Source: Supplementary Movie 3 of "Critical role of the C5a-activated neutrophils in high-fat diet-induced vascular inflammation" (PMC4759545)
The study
The authors feed mice a high-fat diet (1.25% cholesterol, 20% fat) or normal chow and use intravital microscopy to examine whether and how diet affects the interaction of leukocytes with the wall of a large artery, the femoral artery.

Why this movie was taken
It belongs to a diet time course (1, 2, 4 or 8 weeks), with a normal-chow control movie for each time. This one is a living, anaesthetised, ventilated wild-type C57BL/6 male mouse fed the high-fat diet for 2 weeks from 7 weeks of age. Rhodamine 6G, a fluorescent dye used to make leukocytes visible, was injected into the right femoral vein; the left femoral artery was then viewed at the level of the epigastric branch with a fluorescence microscope and 20x water immersion objective. Single greyscale panel. The methods state 1 min recordings at 5 frames per second; this file has 60 frames, so its real frame interval is unsure. No clock or scale bar is visible in the supplied frames.

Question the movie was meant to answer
After 2 weeks of this diet, do leukocytes roll on or adhere to the femoral artery surface, and how many?

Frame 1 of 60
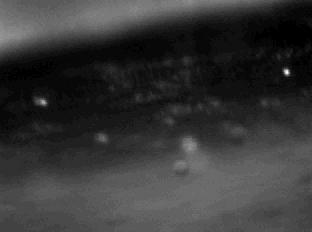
The femoral artery carries fast, pulsatile blood past a single layer of endothelial cells, backed by smooth muscle and adventitia. At arterial shear, leukocytes normally pass without catching. To stop, they usually need selectins to tether and roll them, then activated integrins binding ICAM-1 or VCAM-1 to hold them. In other studies, hypercholesterolaemia raises these endothelial molecules before plaques form; this recording asks whether two weeks of high-fat diet is enough to make this artery catch leukocytes.

Rhodamine 6G accumulates in mitochondria, so leukocytes fluoresce while red cells, which lack mitochondria, stay dark. That probably explains why the vessel appears as a dark band between brighter, dye-loaded surrounding tissue.

At this moment only a few cells stand out. Two compact, bright bodies lie within the band, well apart, and are probably leukocytes at or near the wall facing us, since free-flowing cells would be expected to smear into streaks. The close-up one is slightly elongated, which could mean slow motion, a spread cell or two cells touching. Dimmer, blurred bodies along the lower margin may be leukocytes out of focus or cells in the perivascular tissue. The faint mottling could be wall cells or platelets. One frame cannot separate rolling from firm adhesion.

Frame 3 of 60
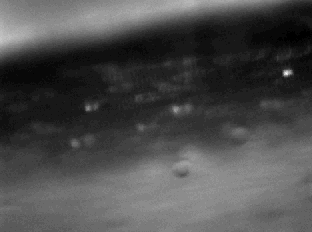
The artery wall now appears to be slowing some leukocytes without stopping most of them. Several dye-loaded cells shift the same way along the vessel axis, from the side of the bright right-hand cell toward the opposite end. They advance about one to two cell widths per frame. At any plausible frame interval this is far slower than arterial blood, so rolling is the likely reading: selectin bonds form at a cell's front and break at its rear as shear pushes it. Matching cells between frames is still tentative.

The brightest leukocyte barely moves across all three frames, as expected if integrins hold it, though this is too brief to call firm adhesion. The other bright cell from the first frame slides about one cell width, dims and is gone one frame later. It was then still about five cell widths short of the field edge, too far to leave at that pace, so it more likely detached into fast flow or slipped out of focus; either way it was not firmly held. Several cells now look paired, but pulsation or frame blending could double one cell, so pairs should not be counted as two. The round body at the lower margin stays put and is probably perivascular.

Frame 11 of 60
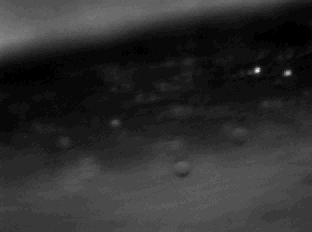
The artery wall is now both rolling leukocytes and holding one still. Two mid-vessel cells can be followed right through: each travels about eight to fifteen cell widths at most, averaging one to two per frame, and stays intact. That steady, slow passage strengthens the rolling reading, probably on P-selectin, though no molecule is labelled here. A third leukocyte enters beside the brightest cell, passes it and continues the same way, while the bright cell holds its place under the same flow. This favours integrin-mediated arrest, though only over about ten frames.

A diffuse glow along the lower margin also drifts downstream, so it is probably an out-of-focus leukocyte on the curving side of the wall rather than perivascular tissue. The two round, rimmed bodies there stay fixed and remain probable tissue structures.

One correction: the central "pair" was at least partly a rolling cell beside a dim, fixed patch, which stayed behind when the cell moved on.

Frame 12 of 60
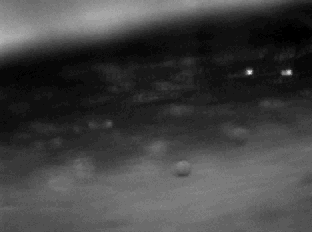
The artery wall keeps rolling leukocytes along while holding one in place. The cell that passed the held leukocyte advances about one cell width further downstream, and two dimmer cells near the downstream end shift the same way by at least as much. Cells moving in parallel at modest steps fit brief bonds forming and breaking under shear, probably selectin-mediated. A blurred body lower on the vessel also seems to move downstream, probably a leukocyte on the out-of-focus, curving wall.

The held leukocyte stays within about a cell width but now looks double along the flow axis. It could be rocking on its attachment with the pulse, or another cell may have arrived beside it; neither is settled. Both downstream cells also gain a fainter partner ahead of them, at similar spacing, so these are more likely blended exposures of single moving cells than new recruits.

The surrounding tissue brightens broadly in one step, more likely illumination or exposure than dye uptake.

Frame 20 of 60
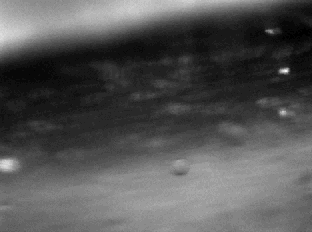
The artery wall keeps drawing leukocytes into slow rolling, while only one stays held. Near the downstream end, three cells on separate paths move forward together. The two nearer mid-vessel leave or fade, while the one on the curving lower wall sharpens as it reaches the field edge, confirming that the earlier diffuse glow was an out-of-focus leukocyte. This cell slows midway, then covers at least twice the distance per frame, the uneven pace expected as selectin bonds form and break, though pulsatile shear could add to it.

The cell that had passed the held one vanishes within a single frame, probably by detaching into fast flow, although loss of focus is possible. A smaller leukocyte then appears about three cell widths downstream of the held cell, on nearly the same path; it rolls for four frames and vanishes at almost the same place. Two more enter at the upstream end, on either side of the held cell, and advance in modest steps. Recruitment therefore continues here, but contact with the wall is brief.

The held leukocyte shifts only as much as the surrounding tissue, which strengthens integrin-mediated arrest. Its double outline came and went, favouring pulse motion or blending over a newly arrived partner.

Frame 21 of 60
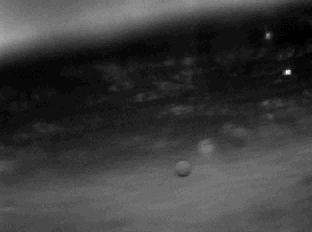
The artery wall keeps leukocytes rolling at different speeds, and one may have just been caught. A blurred cell appears mid-vessel on the curving lower wall, where only dim mottling lay before. It could have tethered there from fast flow, probably through selectins, or moved in quickly while out of focus; it counts as captured only if it now travels slowly.

Of the two leukocytes flanking the held cell, one advances about one cell width, while the one nearer the lower wall moves about twice as far and dims. Such unequal steps under the same pulse point to differences in bonding or local shear. The leukocyte at the downstream edge leaves only a faint glow, so it has probably passed out of view.

The held leukocyte shifts only with the fixed wall mottling and tissue bodies, as expected if integrins anchor it. It looks compact again, supporting a single cell. The whole field dims together, probably from illumination, so brightness alone says little about these cells.

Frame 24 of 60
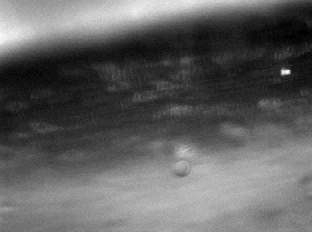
The artery wall is now slowing the blurred leukocyte on its curving lower side, which meets the test set earlier: the cell moves downstream in three short steps, each about half its blurred width or less. The middle step is shortest and the last longest. This halting slow travel fits rolling on bonds that form and break, probably selectin-mediated, although pulsatile shear could also vary the pace. Its first tethering was not seen.

The wall keeps its grip on few others. Of the two leukocytes flanking the held one, the cell farther from the lower wall moves about two cell widths, dims and is gone by the next frame. The nearer one is lost at once. They may have detached into fast flow or left focus.

The held leukocyte still moves only with the fixed tissue, supporting integrin-mediated arrest; its double outline returns, consistent with blending. The final brightening affects the whole field, so it probably reflects illumination or exposure rather than activation. One clear roller and one held cell remain, so interactions here are intermittent and sparse.

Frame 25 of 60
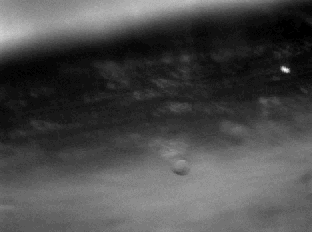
The artery wall keeps its one clear roller moving and recruits no one new. The blurred leukocyte on the curving lower side slides a further half to two-thirds of its width downstream, past the fixed round body, on the same heading as before. This step is at least as long as its last one, so the cell has not settled into arrest. It is probably still rolling on bonds that break at its rear as others form ahead, although rising pulsatile shear could also lengthen the step.

The held leukocyte shifts by about the same small amount and direction as the wall mottling around it, while the round body moves less. That is what a cell anchored to a pulsing artery wall would do, probably through integrins. Its slightly tilted outline is too small a change to call spreading or crawling. The field dims together, probably from illumination, so the faint patches at the downstream end have not necessarily lost any cells.

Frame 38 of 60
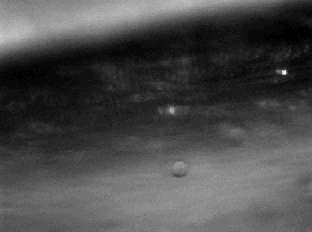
The artery wall has carried its lower-side roller much further, lost it, and slowed two more leukocytes, while its held cell stays put. The blurred leukocyte on the curving lower side speeds up to between one and two of its own widths per frame, then slows to a steady half width or so for four frames, fading as it goes. It is then lost in a single step, still about four widths from the field edge. It therefore did not roll out of view or visibly arrest; it probably detached or dropped out of focus.

Two leukocytes meanwhile appear in line along the mid-vessel. The leading one is bright and can be followed for five frames, moving from almost nothing to nearly two cell widths per frame, before it vanishes in one step, too quickly for a rolling exit. The one behind can be followed continuously into the present mid-vessel cell, at about one to three widths per frame. Both fit fast, halting, selectin-like rolling.

The held leukocyte still shifts only with the wall mottling, favouring integrin-mediated arrest. Work in this same femoral artery preparation, also filmed at 5 frames per second, counts a leukocyte as adherent once it has not moved for 3 seconds (PMC4732655). This cell has been still for 38 frames, over 7 seconds even at that rate, so it already qualifies.

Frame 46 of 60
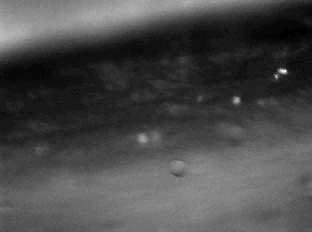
The artery wall goes from one clear roller to several, yet still holds only one leukocyte. The mid-vessel roller continues downstream at an uneven one to three cell widths per frame, then drops out of sight, probably by detaching or losing focus. As it moves it splits into two images and becomes single again, which favours blended exposures of one cell. Another leukocyte shows at the upstream end below the held cell, moves downstream for about two frames and is lost, a contact too brief to become steady rolling.

New leukocytes then appear: one upstream of mid-vessel, one on the curving lower side, and a fainter one farther downstream. The last two advance about one to three widths per frame, consistent with selectin-mediated rolling. The upstream cell's step is unclear because its image is doubled. A diffuse glow also drifts downstream along the lower margin, probably a further leukocyte out of focus on the curving wall.

Another cell enters upstream, approaches the held leukocyte and is probably the small body now just past it. The held cell moves only with the wall, so it resists the flow that carries this neighbour by, as integrin-mediated arrest would predict. The number of rollers rises here, but rolling had not stopped beforehand, so this is a swing in a continuing traffic rather than a separate burst.

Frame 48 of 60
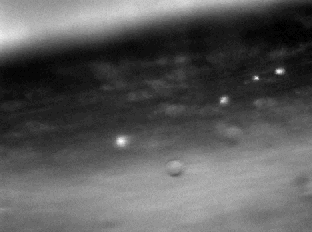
The artery wall now carries three leukocytes along at different speeds while its one held cell stays in place. The small body beside the held cell separates from it, moving about one of its own widths and then at least two, so it was a passing neighbour rather than part of that cell. Its speed-up could mean bonds are failing faster than they form, or that pulsatile shear is rising.

Measured against the wall, the mid-vessel leukocyte advances only about three-quarters of a width per step, the steadiest and slowest of the three, consistent with better-bonded, probably selectin-mediated rolling. The one on the curving lower wall moves about one width, then somewhat less. It becomes single and compact, probably coming into focus, which supports one cell rather than a pair. Because these cells differ under the same pulse, bond number or local shear must differ between them.

The faint downstream cell and the dim body ahead of the mid-vessel roller are both lost in one step. The held leukocyte shifts only with the wall, still favouring integrin-mediated arrest.

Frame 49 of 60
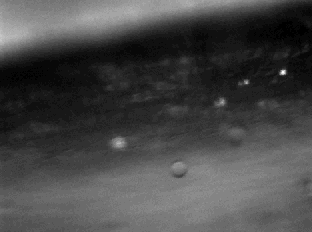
The artery wall keeps all three leukocytes rolling while the wall itself shifts beneath them, probably with the pulse, though this animal is ventilated and breathing could contribute. The wall mottling, held leukocyte and round body all move slightly upstream together, while the three rollers move downstream. Measured against the wall, the small cell that left the held leukocyte travels two to three of its widths, the mid-vessel cell just under one, and the cell on the curving lower side about half. The first still seems the most loosely bonded, probably through few selectin bonds. The mid-vessel cell keeps the pace it had before, while the lower cell has slowed over successive steps to about the same distance per frame. The difference between those two was therefore passing rather than fixed, as expected if bond numbers fluctuate.

The held leukocyte resists the drag that carries these three, strengthening integrin-mediated arrest. The lower cell's wider outline and the small cell's faint trailing-side partner are more likely blended exposures than spreading or pairing, and the dimming is field-wide. No new leukocyte clearly arrives.

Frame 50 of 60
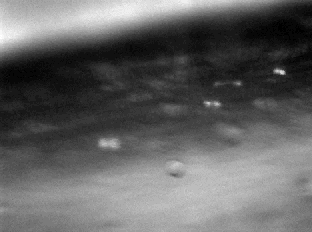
The artery wall still carries three leukocytes along, but part of this step is the wall itself swinging back downstream, reversing the last shift, probably with the pulse or the ventilator. The held leukocyte, the wall mottling and the round tissue body all move together by a similar small amount, so the held cell is still anchored, as integrin-mediated arrest would predict.

Once that shift is subtracted, the mid-vessel and lower-wall leukocytes each gain nearly one width, judged from the middle of their doubled images, consistent with continued, probably selectin-mediated rolling. The small cell is drawn into a faint line with a spot at each end. It is probably one fast-moving cell caught at two moments: the middle of the line lies about three of its widths on, and the leading spot about five. That makes it the fastest of the three and probably the one with fewest bonds, although higher local shear could do the same and a second cell ahead of it is not excluded.

The held cell and both slower rollers look doubled at the same moment, with the closest spacing in the held cell, which favours blended exposures over pairing. No new leukocyte clearly arrives, and the brightening is field-wide.

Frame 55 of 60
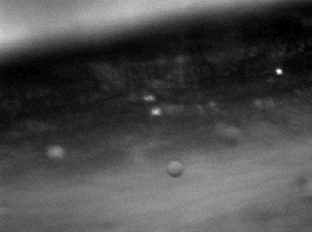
The artery wall keeps its grip on the small leukocyte and is now rolling more cells, still with only one held. The small cell takes two long steps and draws level with the mid-vessel roller, passes it and then slows until the two travel nearly side by side. The mid-vessel cell also changes pace: it takes its two longest steps, about two widths each, just as the small cell is fastest, and both then slow together to about ten to twelve pixels' worth of wall per frame, one and a half to two and a half of their widths. A shared change in shear along that part of the artery could explain this, as could bonds, probably selectin-mediated, being lost and re-formed in both. The lower-wall leukocyte does the opposite, quickening from under one width to about one and a half.

Two further cells appear midway. One, upstream of mid-vessel, is a faint streak first, then compact and slow, as expected if the wall tethered it from faster flow, though focus could contribute. The other, blurred on the curving lower side, drifts downstream and fades, probably out of focus.

The held leukocyte strays only as far as the round tissue body while all these cells pass downstream, favouring integrin-mediated arrest. Rolling is common in this interval, while new arrest remains rare.

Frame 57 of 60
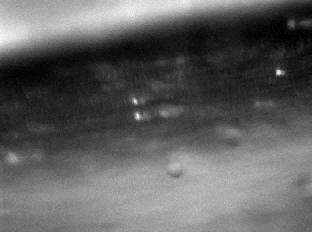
The artery wall keeps rolling its leukocytes at unequal speeds, and the one on the curving lower side now breaks into a run. It advances about half its blurred width, then about two, leaving a fainter image behind that is probably part of the same blended exposure. The small and mid-vessel cells, nearly abreast, take only about one width per step, so a pulse acting equally on all of them would not explain that run. The lower cell has probably lost bonds, presumably selectin-mediated, or met higher local shear.

Behind the mid-vessel pair, a blurred leukocyte crosses the dim fixed patch at up to two widths per frame. It is probably the cell that recently slowed there, which would mean it is rolling, not arresting.

Another leukocyte appears at the upstream end, near the opposite margin; one view of a doubled outline cannot show whether it is rolling. The held cell shifts upstream and back with the round body, favouring integrin-mediated arrest, and no second cell joins it.

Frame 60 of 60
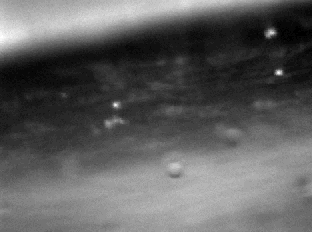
The artery wall keeps recruiting rollers to the end but gains no second held leukocyte. The cell newly seen upstream is clearly rolling: it barely moves at first, then advances about half to one and a half widths per step, as expected if probably selectin-mediated bonds are giving way faster. The blurred leukocyte catches the mid-vessel roller, and they end up touching or overlapping, with identities unclear. They continue downstream, so contact has not caused arrest. The small cell advances about one to one and a half widths per step.

A streak with a bright head appears ahead of the small cell for one frame. The small cell remains behind, so this is probably another leukocyte passing quickly. The lower-wall roller disappears at the field edge, probably having left.

The held cell moves only with the wall throughout, without measurable crawling, favouring integrin-mediated arrest. That is 12 seconds at 5 frames per second, and longer if frames were dropped. Published work on this femoral artery preparation counts a cell as adherent after 3 seconds without movement (PMC3591208), so this one qualifies either way. Overall, this artery supports repeated rolling and one sustained hold; one animal cannot by itself attribute that to diet.

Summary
Arterial shear normally sweeps leukocytes past the endothelium. In general, selectin bonds let a cell roll, and activated integrins can then stop it. No molecule is labelled here, so these mechanisms are inferred. Rhodamine 6G shows the leukocytes against dark, red-cell-filled blood.

At 5 frames per second the movie spans about 12 s; if frames were dropped to fit the 1 min recording, nearer 60 s. Times below assume 5 frames per second.

Rolling never stopped, but its density varied. Many leukocytes rolled downstream in frames 1–20 (0–4 s), mostly at one to two cell widths per frame. One clear roller remained in frames 23–32 (about 5–6 s), two followed in line along the mid-vessel from frames 33–34 (7 s), and from frame 43 (9 s) to the end several rolled at once. Cells sped up, slowed and often vanished within one step well inside the field, consistent with fragile attachment, although focus and pulsatile flow also contribute. One leukocyte stayed held throughout: it followed the wall's own shifts to within a small fraction of its width.

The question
Largely answered for this animal. Leukocytes do roll on this artery after two weeks of high-fat diet: about twenty slow passages can be followed over several frames, and roughly a dozen cross a line through mid-vessel. The counts are approximate because cells were lost, overlapped or looked doubled in blended exposures.

One leukocyte remained in place from frame 1 to frame 60. This femoral artery preparation is scored for adhesion after 3 s without movement (PMC3591208, PMC4732655), so it counts as adherent at either frame interval. No second sustained hold appeared.

The paired two-week chow movie, by the same measure, shows only a few small, mostly faint cells moving slowly at one end of the field, for two to four frames each, and none held. Its wall is brighter and its view less clear, so some cells could be missed there. The contrast fits a diet effect, but one mouse per diet cannot establish it; replicate animals are needed.

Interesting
1. Neighbouring rollers change pace together while a distant one does not. The small leukocyte and the mid-vessel cell ran fastest at the same time and then slowed side by side (frames 50–60), while the lower-wall cell quickened until it left. This suggests local shear acts on neighbours alike, with bond turnover adding to it. I am fairly sure of the motion, unsure of the cause. Faster imaging with a pulse and ventilator record, then P-selectin blockade, would test it.

2. The held leukocyte stays compact, with no detectable crawling or lasting partner, while others pass. It could be arrested before spreading, or lodged at a small adhesive site. I am confident it stayed in place, less so about its shape because of blending. Longer imaging with integrin or ICAM-1/VCAM-1 blockade, and a marker of leukocyte type, would help.

3. Faint patches stay fixed to the wall, and some rollers cross them. In the sharper frames several are outlined ovals with dim centres, lying along the vessel, which suggests wall cells, probably endothelium, with dye around an unstained nucleus; similar patches appear in the chow artery. Adherent platelets, which could offer P-selectin, are less likely but not excluded. An endothelial marker such as CD31, with platelet labelling (anti-GPIbβ), would settle it.

